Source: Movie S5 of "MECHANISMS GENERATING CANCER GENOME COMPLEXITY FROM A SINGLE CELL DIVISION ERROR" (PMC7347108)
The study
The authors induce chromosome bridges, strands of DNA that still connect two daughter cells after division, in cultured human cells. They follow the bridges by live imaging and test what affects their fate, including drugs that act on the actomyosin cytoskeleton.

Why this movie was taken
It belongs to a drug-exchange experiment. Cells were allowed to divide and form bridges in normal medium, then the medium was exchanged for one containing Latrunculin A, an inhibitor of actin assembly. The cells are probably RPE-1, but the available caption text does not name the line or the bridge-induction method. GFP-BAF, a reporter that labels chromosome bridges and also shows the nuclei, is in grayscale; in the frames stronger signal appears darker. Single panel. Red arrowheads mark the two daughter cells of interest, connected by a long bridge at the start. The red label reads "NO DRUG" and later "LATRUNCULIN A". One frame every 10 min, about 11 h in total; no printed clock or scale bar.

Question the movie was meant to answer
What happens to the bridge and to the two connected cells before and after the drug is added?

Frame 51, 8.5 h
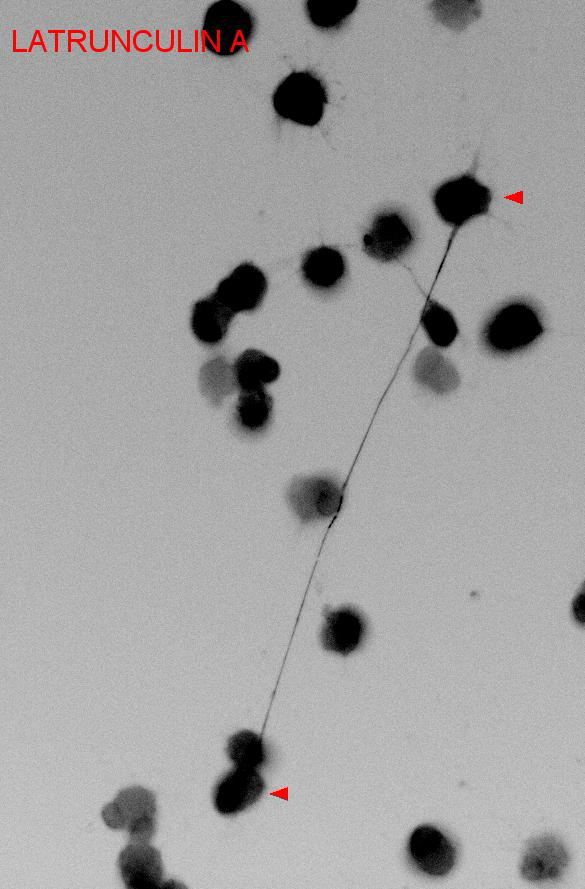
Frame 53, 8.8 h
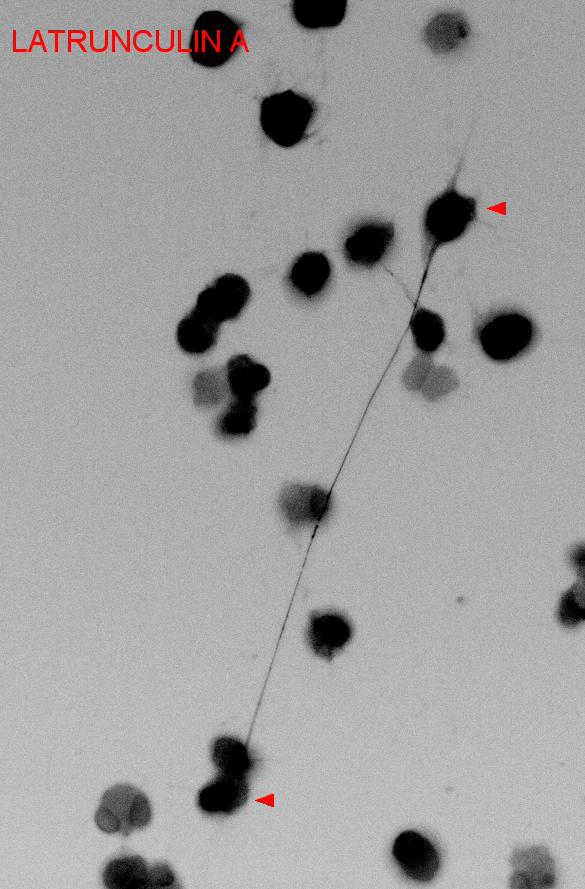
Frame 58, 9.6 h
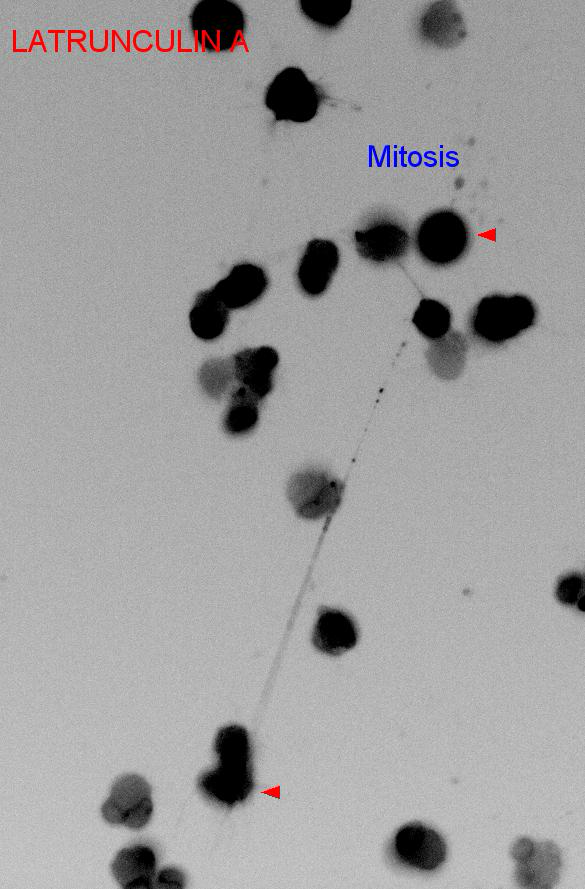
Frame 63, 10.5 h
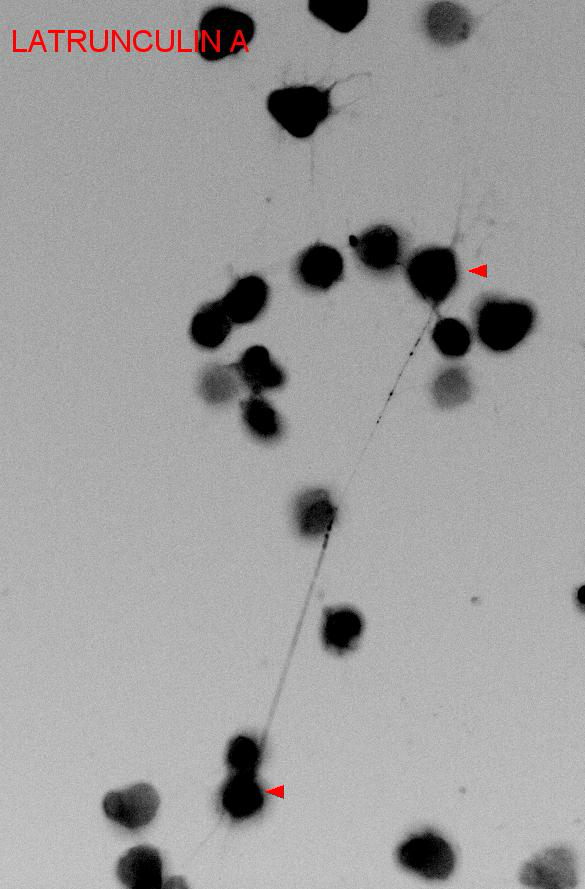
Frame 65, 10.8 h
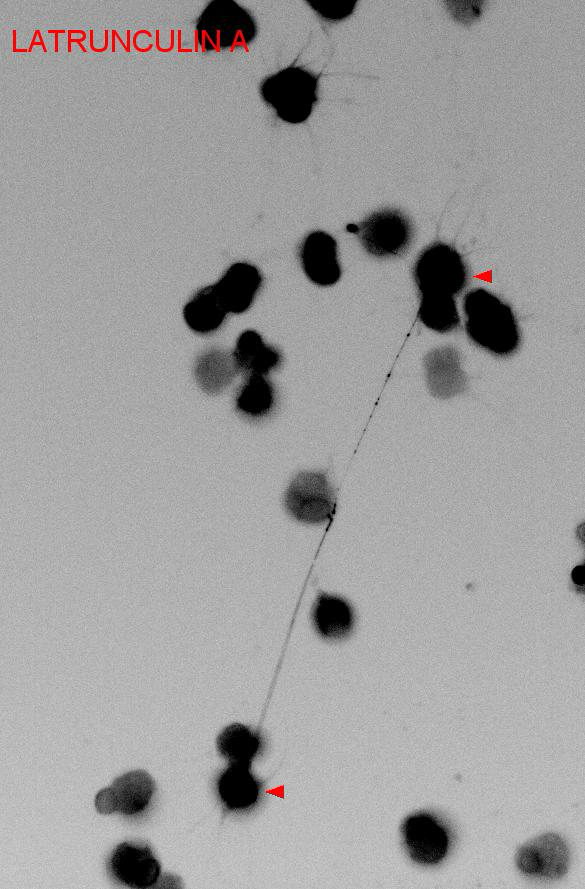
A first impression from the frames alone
The mitotic loss of BAF stops near the bridge midpoint, at a long-lived BAF-rich landmark. Seen: BAF leaves the mitotic daughter's half progressively (a gap at its end by 9.3 h, reaching toward the mid-way neighbour by 9.6 h, nearly unlabelled at 10.0 h), while the interphase sister's half stays labelled. The stop lies close to a BAF-rich, often kinked stretch noticeable on and off since about 1.5 h and close to the geometric midpoint of the bridge. Established: BAF is phosphorylated at mitotic entry and leaves DNA. Inference: the cell of origin may impose a compartment boundary, such as a midbody remnant or abscission plug around intact chromatin, which separates mitotic from interphase cytoplasm. The alternative is a diffusing kinase that is neutralised partway by phosphatase from the sister. A fixed barrier predicts a sharp, stationary stop; diffusion predicts a graded one that depends on bridge length.

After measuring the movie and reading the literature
Mitosis strips half of one DNA bridge
In one filmed pair of cells still joined by a DNA strand, the DNA-coating protein BAF came off only the half nearest the cell that entered mitosis, up to around a long-lived bright patch near the middle, and later returned from that same side; why it stopped there is untested.

What this material cannot test comes first: there is no midbody, membrane or kinase marker, and no dye exchange, so any barrier is inference. The measured event is one bridge in one mitosis.

Two daughters in Movie S5 remain joined by a long bridge when the upper one alone enters mitosis. BAF, known to leave DNA at mitotic entry and reload at exit, comes off only the mitotic daughter's side. After straightening the bridge, signal just above the midpoint falls from about 190 to zero between frames 57 and 60, while the sister's end stays at 115-140. The lower half is blurred then, but the measure sums across the bridge, so blur does not explain its survival.

Loss travels from the mitotic cell toward the middle over about 40 minutes and ends near a BAF-dense, kinked stretch present since frame 11. The first reader was right on these points. The claim of a stop at the landmark is weaker: a neighbour covers that interval, the match is about +/-20 px, and recovery starts in frame 61, one frame after full stripping. The front may have stopped because mitosis ended.

The return of BAF, not in the first report, also starts from the mitotic daughter and reaches the middle last, in frames 64-66. The labelled sister half does not visibly supply the bare half. That suits two compartments, but slow transport in a thin tube would look similar.

Movie S2 looks like a second case. When its right cell rounds up in frames 96-97, a long-lived mid-bridge node and the left half remain labelled. But my right-side ridge measure did not fall below earlier values, because the rounding cell hides that side, so the loss there is by eye only. GFP right of the node rises from 74 to 169. On the left it wandered (63, 83, 58), and the left nucleus brightened, so some exchange cannot be excluded. In Movie S7 a broken stub inside one mitotic cell loses nearly all BAF.

I favour a cytoplasmic boundary at the former division site, at about 42 percent; spread cut short by mitotic exit is the main rival at about 30 percent. The dense stretch may instead mark envelope rupture, as the source paper suggests for BAF accumulations.

The source prints the S2 mitosis in Fig. 1B and notes the S5 mitosis, but passages read do not describe half-stripping. Fig. S5 and several other figures were not opened. Seven searches found no report. Midbody and membrane markers with one-minute imaging of bridges of different lengths would decide.

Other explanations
1. Time-limited spread: kinase activity diffuses along a thin tube and mitosis ends before it passes the middle; no barrier. About 30%. For: front steps shrink (roughly 80, 45, 15-20, 20 px per frame, by eye) and recovery begins one frame after full stripping. Against: S2 looks split halfway on a much shorter bridge, but only by eye and for 2 frames.
2. Kinase neutralised midway by phosphatase from the sister (no wall). About 12%. For: predicts a midpoint stop; same-side recovery is also compatible if the tube transports slowly. Against: needs no landmark. Not excluded.
3. The dense BAF stretch or beads resist stripping. About 8%. For: beads outlast thin bridge in frames 57-59; the S2 node stays. Against: ordinary-density bridge beyond the stretch is also spared; S7's bright stub is stripped.
4. Neighbour cell pinches or hides the bridge at that point. About 5%. S2 has no neighbour there, but is the weaker case.
5. Break with recoil, or defocus. About 3%. Integrated lower-half signal is unchanged, dashes and beads keep position and the line is relabelled; the caption presents the bridge as unbroken.

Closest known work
Nearest opened: PMC7347108 (source, passages): same movies; bridges intact into the next mitosis and mis-segregation. Left as new: the one-sided, progressive and reversible BAF loss along one intact bridge, in one measured case.
PMC13258145 (opened): BAF binds and stabilises chromatin bridges; states that mitotic phosphorylation releases BAF and PP2A-Ankle2 dephosphorylation reloads it. So release and return are known; their restriction to half a shared bridge was not in passages read.
PMC10131833 (opened): ANKLE1 at the midbody bulge; a midbody landmark, not a barrier to BAF or kinase.
PMC8699595 (opened): abscission checkpoint review; bridges delay abscission and keep a narrow canal, about 100 nm at secondary ingression; nothing in passages read on one daughter's mitosis along a bridge.
PMC7438335 (abstract only): BAF phosphorylation cycle and local PP4 protection at centromeres.
PMC3411112, PMC12217976 (abstracts only): abscission checkpoint.
Seven searches gave no equivalent; classic tests of cytoplasmic continuity were not found in the searchable set.

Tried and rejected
Defocus as cause of loss: rejected (integrated signal kept in the blurred half, zero in the other). Break and recoil: disfavoured. Bleaching: rejected (one-sided and reversible). Exact front position: not resolvable behind the neighbour. S2 right-half loss: tested and not confirmed. S2 as proof of no exchange: withdrawn, because left-side values varied. First aperture script failed, replaced in a check. Rows 340-380 in frames 50-51 and 525-545 throughout are contaminated by neighbours and not used; the dip near y 587 is debris or a gap. Missing tests, not possible here: midbody and membrane markers, CDK1 sensor, dye exchange, faster sampling, several bridge lengths.

